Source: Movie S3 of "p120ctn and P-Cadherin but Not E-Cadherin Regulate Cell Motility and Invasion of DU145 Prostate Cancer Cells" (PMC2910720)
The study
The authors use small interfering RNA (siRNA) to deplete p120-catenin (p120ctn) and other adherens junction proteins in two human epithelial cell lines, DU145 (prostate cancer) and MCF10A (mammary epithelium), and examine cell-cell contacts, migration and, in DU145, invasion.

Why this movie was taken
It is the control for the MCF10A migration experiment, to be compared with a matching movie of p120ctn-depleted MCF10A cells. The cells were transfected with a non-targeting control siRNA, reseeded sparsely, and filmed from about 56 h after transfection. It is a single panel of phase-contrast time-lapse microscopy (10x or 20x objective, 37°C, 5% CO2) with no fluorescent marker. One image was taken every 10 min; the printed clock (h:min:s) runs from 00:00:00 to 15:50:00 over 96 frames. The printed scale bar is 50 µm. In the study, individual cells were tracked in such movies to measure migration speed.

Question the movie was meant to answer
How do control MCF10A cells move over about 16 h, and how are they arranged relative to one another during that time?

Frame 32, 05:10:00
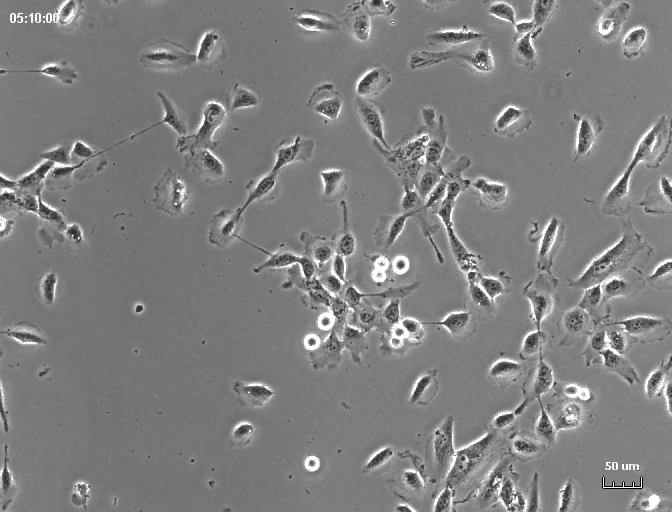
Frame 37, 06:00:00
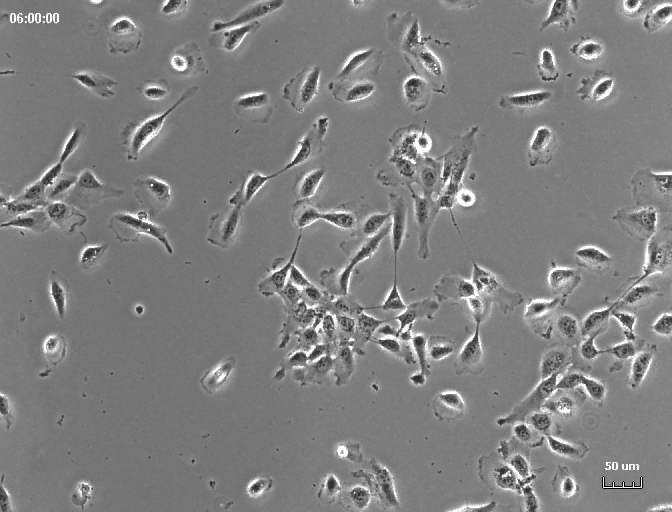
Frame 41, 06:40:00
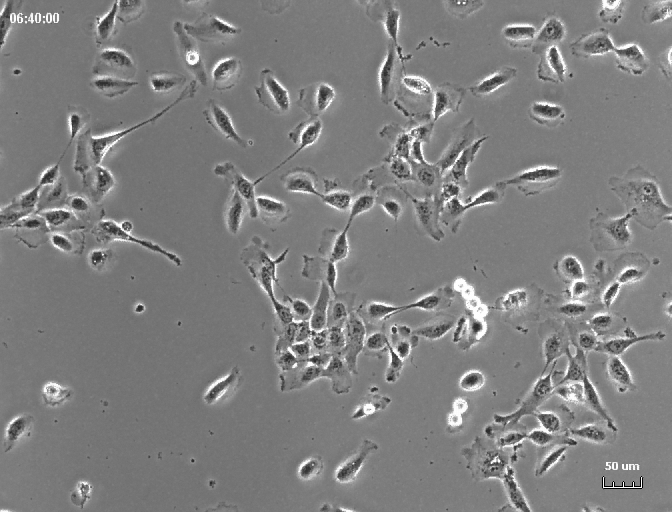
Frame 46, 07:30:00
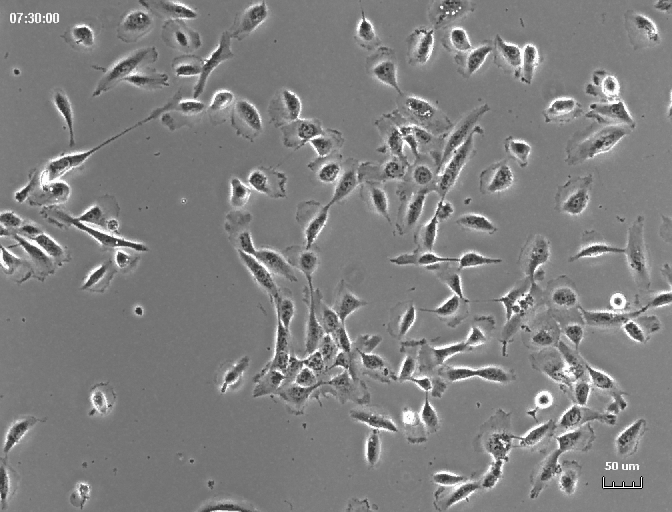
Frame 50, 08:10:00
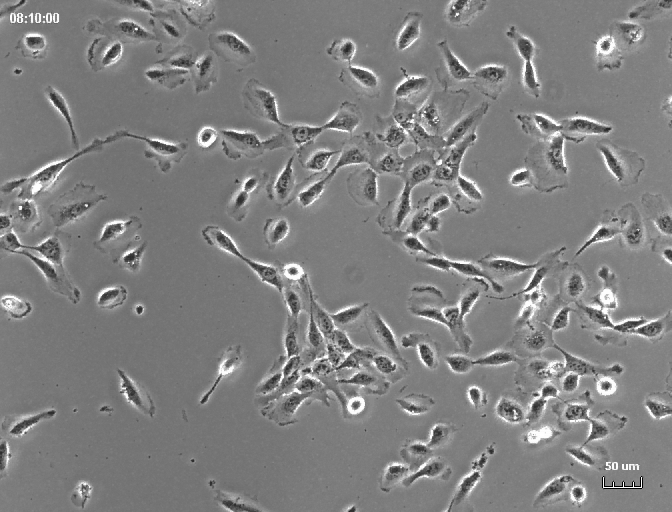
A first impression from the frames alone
Neighbouring cells enter mitosis together in local bursts. Seen: round cells and fresh daughter pairs appear side by side in several places. The clearest cases are the quartet beside the central group at 5:10-5:20 and the row of four daughters at 6:40. The summary's hand list (71 divisions, 16 pairs within 80 µm and 30 min, about twice the shuffled expectation) suggests more than chance. Inference: the pairs may be sisters or cousins that stayed close, or a local cue may act, such as contact loss, stretch or a secreted factor. Members swap partners constantly, so persistent kinship would itself be notable in such a fluid group.

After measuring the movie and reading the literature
Nearby breast cells sometimes divide within minutes
In one control film of human breast cells, 22 pairs of nearby divisions fell within half an hour of each other where about 11 were expected, nearly all the excess being in the first half of the film, and whether the partners were sisters is untested.

The two tests that would settle the cause, tracing partners to a common mother and repeating the count in a second control film, could not be done. What follows is a count from one film.

Sparse MCF10A cells crawl quickly and change neighbours often, so adjacent cells have no obvious reason to divide together. I scored the film again, aware of the claim but without the reader's list, and found 80 divisions after correcting three stage jumps. Twenty-two pairs lay within 80 µm and 30 minutes. Shuffling times predicts 10.4 (p=0.0007); placing each division on a random cell in its own frame, which controls density and overall rate, predicts 11.5 (p=0.007).

The excess is narrow. The first half has 15 pairs where 4-6 are expected; the second has 6 where 5-7 are expected. The bursts at 5:00-5:40 and 6:40 are plain, and the tightest, four divisions within 72 µm at 4:00-4:20, was missed by the reader. The groups at 12:00 and 12:30 are real mitoses in a film-wide rise and need no local explanation. Leaving out both central bursts gives 13 pairs against 7-9 (p=0.03 or 0.11).

No other film confirms it. p120-catenin-depleted MCF10A cells give 12 pairs against about 8 (p=0.09), leaning in the opposite half of the film, with no excess of tight pairs. A rough DU145 list gives 5 against 2.6 (p=0.10).

Kinship is the most economical explanation, though only inferred. Cells had been plated for about two days, about three generations at the observed rate. Sister cycle times correlate at 0.73 in another line; on assumed cycle statistics a fifth to a third of sisters would divide within 35 minutes. One pair had been touching for two hours. Against it, the closest pairs are more tightly timed than sisters should be, the third cell at 6:40 came from elsewhere, and the second half shows nothing. Chance concentrated in one group of one film remains a serious rival; a short-range trigger is possible but has no direct support.

The source paper's Figure 2 and the passages searched do not report division timing. Kin-correlated cycle timing is well known. What is left is a modest, unreplicated count. A longer film with marked lineages, comparing kin with non-kin neighbours, would decide it.

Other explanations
1. Chance, inflated by a few bursts and by choice of example (about 33%). For: 1 of 3 scored films significant; excess only in frames 1-48; p=0.05-0.11 under the density null when single or both early bursts are left out; window chosen by someone who had seen the film. Against: both nulls agree on the full list, and at 80 and 120 µm.

2. A local trigger on cells already in G2: contact loss, stretch, a secreted factor or a neighbour's mitosis (about 12%). For: sharp timing; an outsider joins the 6:40 burst; no excess of tight pairs in S4. Against: no cue seen; S4 has fewer divisions and faster cells, so kin dispersal or low numbers predict the same. The S3-S4 difference was not tested.

3. Regional differences in cycling (about 5%). For: early bursts lie in the central group, and the pair deficit at 4-8 h lag suggests the active area shifts. Against: steady regional rates are preserved by time shuffling; a shifting one is not excluded.

Artefacts checked: stage jumps corrected; dying, debris-laden and migrating rounded cells excluded; events 900/901 lie 19 µm apart but have separate rings, as do the S4 pair 18 µm apart. No repeated frames.

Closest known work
Nearest opened: PMC6299096 (passages), colon cancer cells: intermitotic times correlate in sisters (0.73) and cousins (0.34); sisters tend to be close, while unrelated cells at similar distances did not share fates. Same: kinship links nearness and timing. Differs: lineages traced, other line, fate under cisplatin rather than clustering of mitoses.

PMC7018508 (opened by passages): cycle-length correlations up to second cousins, not due to spatial inhomogeneity. Differs: no test of mitotic clustering among mobile neighbours.

PMC13624361 (opened by passages): MDA-MB-468 lineages; suggests synchronisation by ancestry and intercellular communication, as hypothesis.

PMC6381790 (abstract only): stress and shape cue mitosis in Xenopus tissue. PMC11308913 (abstract only): ERK waves in MCF10A set off by apoptosis.

Left as new: only a count of space-time clustering of mitoses in one film of sparse, mobile MCF10A. I found no paper with that test, from five searches of titles and abstracts.

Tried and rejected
Needed but not done: tracing partners back to a mother (10-min steps among crossing cells, and a film about one cycle long); sister dispersal after division, same reason; blind second scoring; a replicate control MCF10A film (none available); a direct S3-S4 comparison.

Done: the first detector merged neighbouring mitoses, which would hide clusters; a second search recovered ten events. Unfinished rounding at frames 95-96 not counted. Dropping five less certain events leaves 21 pairs against about 10. First S1 run found nothing because of lower contrast; rescaled and scored roughly. Pooling S3 and S4 gives 34 against 18, p=0.0005, but S3 drives it, so it is not a replicate.

